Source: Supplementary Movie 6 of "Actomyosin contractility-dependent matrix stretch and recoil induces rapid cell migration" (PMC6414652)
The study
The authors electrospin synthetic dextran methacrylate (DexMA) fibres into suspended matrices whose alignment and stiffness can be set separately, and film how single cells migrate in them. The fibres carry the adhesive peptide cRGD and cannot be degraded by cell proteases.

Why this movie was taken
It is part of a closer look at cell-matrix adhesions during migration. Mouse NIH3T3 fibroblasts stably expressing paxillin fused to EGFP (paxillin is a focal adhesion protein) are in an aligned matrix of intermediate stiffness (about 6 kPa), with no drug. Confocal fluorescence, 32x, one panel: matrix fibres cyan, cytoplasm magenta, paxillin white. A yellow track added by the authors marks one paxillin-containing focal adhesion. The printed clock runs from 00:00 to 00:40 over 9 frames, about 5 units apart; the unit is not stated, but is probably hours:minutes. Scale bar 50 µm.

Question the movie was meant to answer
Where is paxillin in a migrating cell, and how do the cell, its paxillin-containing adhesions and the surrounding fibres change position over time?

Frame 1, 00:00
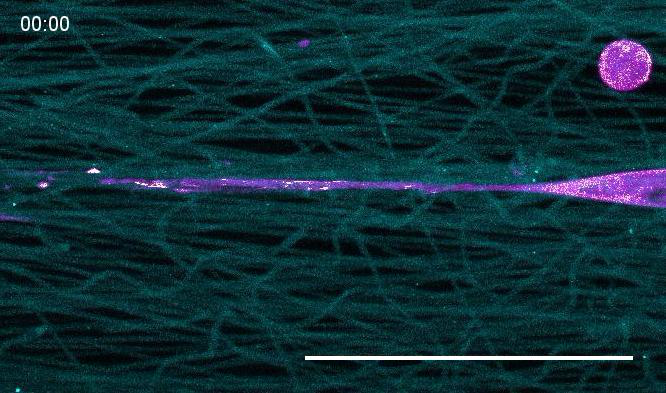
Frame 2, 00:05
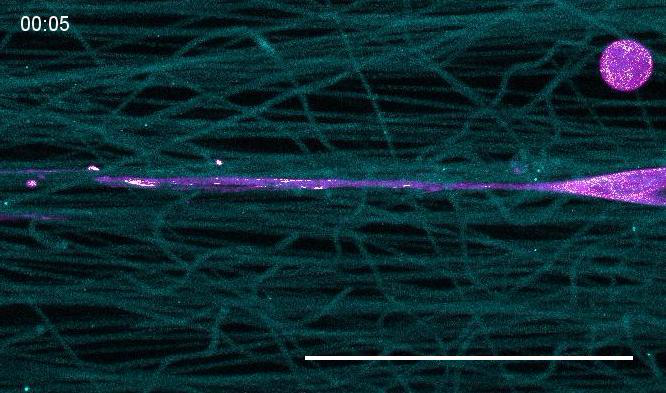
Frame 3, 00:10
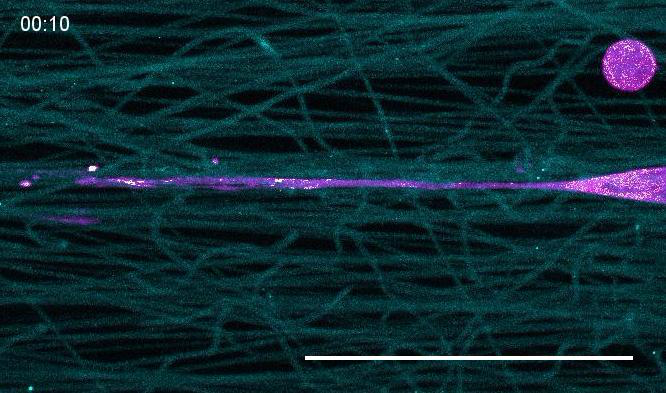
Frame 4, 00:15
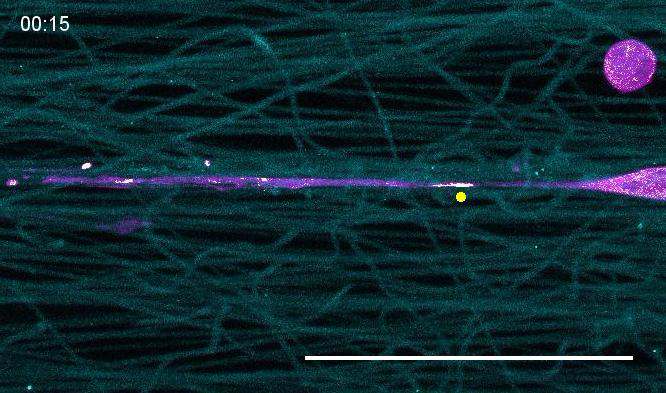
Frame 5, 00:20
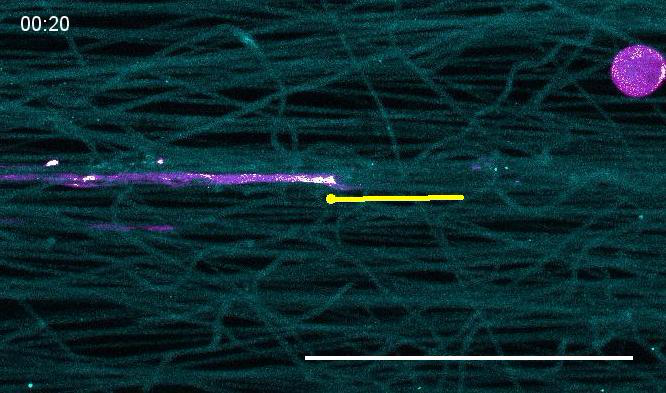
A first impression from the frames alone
Off-tail paxillin spots act as a strain gauge and show that the tail shortens much more than the adjacent matrix. Seen: the spacing of these two spots falls from about 19 µm at 00:05 to 18 µm at 00:15, drops to about 16.5 µm at rupture, then stays nearly constant. That is roughly 10% across the rupture, while the tail shortens by nearly a third. The spots move about 5 and 7 µm, and specks by the old neck about 6 µm, but the tracked adhesion between them moves about 20 µm. Extending the spots' gradient to the adhesion would give only about 11 µm. Inference: around 9 µm or more of the jump is slip or a very local fibre recoil. This gives a way to separate riding from sliding within one movie. It also suggests the local matrix was already shortening slightly before the break.

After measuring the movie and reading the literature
Snapped cell tail shortens more than marked fibres
In one crawling fibroblast whose tail snapped, the broken end sprang back about 20 micrometres while a fibre speck and fibre texture beside the tail moved about 9, but it remains unsettled whether the end slid along its fibre or rode a gripped fibre that recoiled further than its neighbours.

The decisive question, whether the adhesion slid along its fibre, cannot be answered from this movie. I tested it as far as the pixels allow, and the test leans mildly against sliding. Everything below is one cell and one rupture.

A fibroblast crawling through elastic fibres pulls on them through a long tail. When the tail snaps, fibres spring back and a piece of tail stays behind. The authors call the paxillin puncta in it "tethered to the matrix".

The reader's measurements hold. The off-tail spots sit 19.2, 18.8 and 18.5 µm apart before the break and about 16-17 µm after, jumping 5.2 and 7.2 µm. Fibre texture near each moves similarly. The tracked adhesion jumps 20-21 µm. The reader's extrapolation is replaced by direct markers: a fibre-channel speck beside the tail moves 9.25 µm, and texture at x 330-420 moves 8.7-9.6 µm. Drift is excluded by the round cell. Inside the tail, landmarks up to x about 300 mostly keep pace with the matrix; between there and the streak the tail shortens about 39%, but landmarks in that stretch do not match reliably.

The interpretation is weaker. The reader allowed "slip or a very local fibre recoil". Thin strips flanking the streak match best at -121 to -134 px, near the adhesion's own shift, rather than the -60 px of the speck. Below the tail the -60 alternative is hidden, and a wider window above had given -58, so this is a hint, not proof. It fits the paper's beads: a gripped fibre stretches about 1.6-fold and recoils, while an ungripped one does not stretch; the neck's ratio is 1.64. Off-tail markers may therefore report ungripped fibres and cannot serve as a gauge for the gripped one. Identity is a further risk, since the streak is bright in a single frame before the break. The end also keeps retracting afterwards (35 px against 14 px for the speck by frame 9), so any re-locking is incomplete. Pre-break shortening is near noise.

Movie 5 shows a similar mismatch by eye only; no other movie gives a measured repeat.

Supp. Fig. 5b prints these frames and labels these plaques without comparing displacements. The nearest opened paper is the source itself; adhesion sliding and stick-slip rear release are known elsewhere. What is new is a measured mismatch in one event: a modest caution about "tethered". Beads on the engaged fibre, imaged every few seconds, would settle it.

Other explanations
1. True slip of adhesion or neck along its fibre, several µm or more: 0.32. For: speck and texture at x 330-420 move only 9 µm; excess mostly arises in the break interval. Against: flanking texture at the streak prefers -121 to -134 px; engaged fibre unresolved.
2. Wrong identity: 0.2. The streak is bright in one frame only before the break; the bright end could be retracting neck in which paxillin gathered (saturated pixels 81 to 163). Label content of the neck up to x 475 in frame 4 (133k) equals that of the compact end (134k), but the pixels saturate and the cut point was chosen (89k to 137k for cuts at 430 to 490), so this is weak. The authors make the same link (label iii).
3. Spots slip on their fibres: disfavoured. Texture at B 46-49 px against 47; at A 30-31 against 34.
4. Drift or registration: rejected.
5. Matrix shortening before the break: the matrix left of the neck shifts left 1-2 µm, but the spacing change is near noise.

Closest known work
Nearest opened: PMC6414652 (source): same event, bead-pair strain gauge, engaged versus non-engaged fibres. Left as new: only the measured mismatch between tail end and neighbouring matrix in this one event.
PMC11062138 (passages opened): stick-slip friction and rear retraction on 1D lanes; rigid lanes, intact cells.
PMC8007706 (passages opened): inward-sliding integrin adhesions, 0.2-0.4 µm/min; slow, tied to actin flow, no rupture.
PMC2902720 and PMC6941913: could not be opened; leads by title only.
PMC7128007: abstract only, a 1D model of cell springs on elastic matrix.

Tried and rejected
Large-window block matching was ambiguous near the tail. Narrow strips and specks were used instead. Strips below the tail at y 198 were inconsistent (-60, -80, -34). Thin strips nearer the tail gave -79 to -81 at x 390 and about -122 at x 415; a suspected artefact from the drawn yellow dot was tested by widening its mask from 4 to 12 px and did not remove the -122 match, so I now count it against slip. These thin-window peaks are post hoc, and chance peaks of 0.5-0.6 are common. Tail texture at x 330-450 and the Movie 5 knot could not be matched. The spot listing in a check stopped with an error at frame 6; a check covered later frames. My first draft favoured slip at 0.5; checks lowered it.

